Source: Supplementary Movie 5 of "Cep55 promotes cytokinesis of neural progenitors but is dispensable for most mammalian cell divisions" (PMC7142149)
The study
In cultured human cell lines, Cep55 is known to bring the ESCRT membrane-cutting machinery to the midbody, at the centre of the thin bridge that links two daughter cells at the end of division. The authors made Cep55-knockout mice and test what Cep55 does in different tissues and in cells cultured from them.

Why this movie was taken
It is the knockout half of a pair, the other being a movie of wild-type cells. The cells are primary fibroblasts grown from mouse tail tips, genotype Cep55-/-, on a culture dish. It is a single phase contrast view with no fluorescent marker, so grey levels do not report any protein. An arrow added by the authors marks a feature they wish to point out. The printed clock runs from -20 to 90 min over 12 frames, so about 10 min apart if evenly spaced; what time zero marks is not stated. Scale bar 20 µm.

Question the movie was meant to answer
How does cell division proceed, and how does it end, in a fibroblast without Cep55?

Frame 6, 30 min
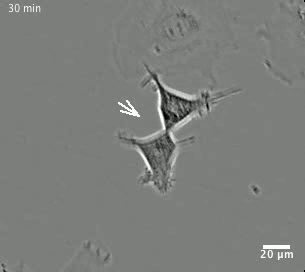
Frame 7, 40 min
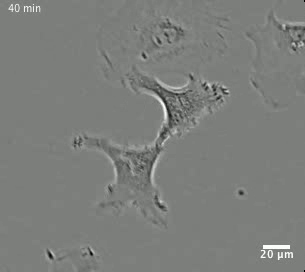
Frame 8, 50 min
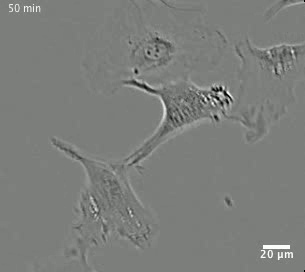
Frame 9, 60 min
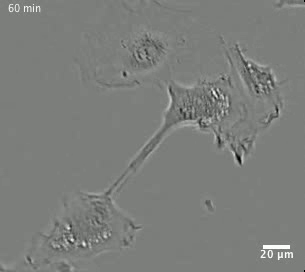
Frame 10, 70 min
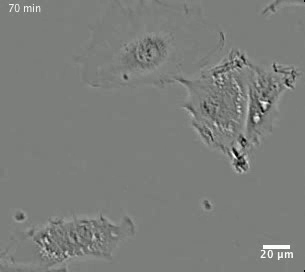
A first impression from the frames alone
Crawling daughters draw the connection from about 15 to 65 µm before it is lost: possible traction-driven scission. Frames: the link is about 15 µm at 40 min, a roughly 40 µm tail at 50 min, and a straight strand about 65 µm long at 60 min that pulls the lower daughter's margin to a corner. By 70 min it is gone and both ends have withdrawn. Inference: traction may rupture the bridge, or complete a cut begun by ESCRT-III, which would make Cep55 unnecessary in motile, adherent cells while leaving it important in tissues where daughters cannot pull apart. Against this, bridge tension delays abscission in HeLa cells, and the wild-type daughters also stretched their link.

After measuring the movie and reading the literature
Daughter cells stretch their link, then separate
Two mouse fibroblasts lacking Cep55 move apart after dividing and draw the link between them out to about 70 µm before it is lost, but a wild-type pair does much the same, other Cep55-lacking cells part with far less stretching, and the idea that crawling breaks the link is already in print.

The deciding tests of the interpretation, blocked migration, force, recoil or a membrane marker, are absent from every movie opened. Whether traction broke this link is therefore untested.

The observation itself holds, for one division. The two Cep55-null daughters respread and move apart while the structure joining them lengthens from about 18 to 42 to 71 µm at 40, 50 and 60 min. At 60 min it is straight and pulls the lower daughter's edge to a corner. By 70 min no trace remains on its path. Frames are not repeated.

The strand is not a uniform bridge. It is a tapering process of the upper daughter, 7-9 µm wide, stepping to a thinner segment of about 30 µm near the lower cell: probably tail plus a shorter bridge.

Strong stretching is neither specific nor regular. The one wild-type pair does the same on the same clock. Across 9 divisions, all of which separated, a link of 40 µm or more was seen first in 4: 2 of 5 Cep55-null, 1 of 1 wild type and 1 of 3 ESCRT-depleted. Three Cep55-null divisions parted with last-seen links of only 21-26 µm, while one ESCRT-depleted cell reached about 98 µm. Sampling of 3-10 min can miss brief stretching.

The source's own tests mostly go against a simple traction rule: equal timing on 0.5 and 64 kPa, 42 of 46 separated on 0.2 kPa, and unchanged or faster separation on poly-L-lysine. Cells still spread in these conditions, so traction was not removed. ESCRT-III is an unlikely cutter: no Chmp4B in 23 of 23 knockouts and no effect of knockdown. Traction and an unknown stretch-independent cut remain about equally likely.

It is not new. Fig. 5i prints this cell with its long link, and Supp. Fig. 14c prints another. The Discussion states the traction idea, contrasts fibroblasts with neural progenitors, and weighs it against the soft substrates; a reviewer had raised cytofission. Tension-induced, ESCRT-free abscission was shown in human fibroblasts in 2018 (PMC5823655), and a 2022 review draws the same inference from these movies (PMC9730121). What is left is a small set of hand-measured link lengths and the caution that much of this 'bridge' looks like tail.

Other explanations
1. A Cep55/ESCRT-III-independent cut not set by stretch, with the tail trailing and then retracting (about 45%). For: timing insensitive to stiffness; 3 of 5 Cep55-null and 2 of 3 ESCRT-depleted divisions show no long link; MKLP1 is normal at knockout midbodies. Against: the lower margin is still pulled at 60 min, so something was attached; such a cutter is unidentified; 5-10 min sampling can miss brief stretching.
2. Residual ESCRT-III made or completed the cut (about 8%). For: about 7% of knockout midbodies were not scored Chmp2B-absent. Against: 0/23 with Chmp4B; knockdown without effect.
3. A fixed breaking length (<2%): last-seen links run from 21 to 98 µm.
4. Artefact of repeats, scale or contrast (<2%): checks.

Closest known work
Nearest: PMC7142149 (opened, the source): same cell, same hypothesis, same tissue contrast.
PMC9730121 (opened, passages): 2022 review saying these data suggest possible mechanical rupture when cells migrate apart over sufficiently long distances, pointing to 'the presented movies', and that this remains to be investigated. It also covers Burton and Taylor 1997 and HeLa bridge tension. In the passages read it gives no link lengths for these cells.
PMC5823655 (opened, passages): human fibroblasts held in suspension then re-plated tear the bridge without ESCRT; 40% within 9 h on soft and >95% on stiff fibronectin, none on PLL. Differs in needing suspension and midbody loss, and in strong stiffness and PLL dependence.
PMC4571092 (not opened; abstract opening): compliance and completion of cytokinesis.
Left as new: only link lengths in 9 divisions, and the point that much of this link looks like tail.

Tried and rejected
Repeated frames (rejected). Knockout-specific stretching (rejected, wild type 1 of 1). Long stretch as a regular prelude to separation (not supported: 4 of 9). Fixed breaking length (rejected). Midbody position from phase width: a step and dark mark at about 42 µm cannot be identified as a midbody. In movie 9 a tubulin-positive remnant stays in the gap for at least 6 min after first being seen parted (54 to 60 min) and is no longer seen at 63; 3-min frames give no recoil rate and do not separate rupture from a biochemical cut. In movie 14, division 2, the separated daughters touch again later (270-320 min); whether they rejoin cannot be told.

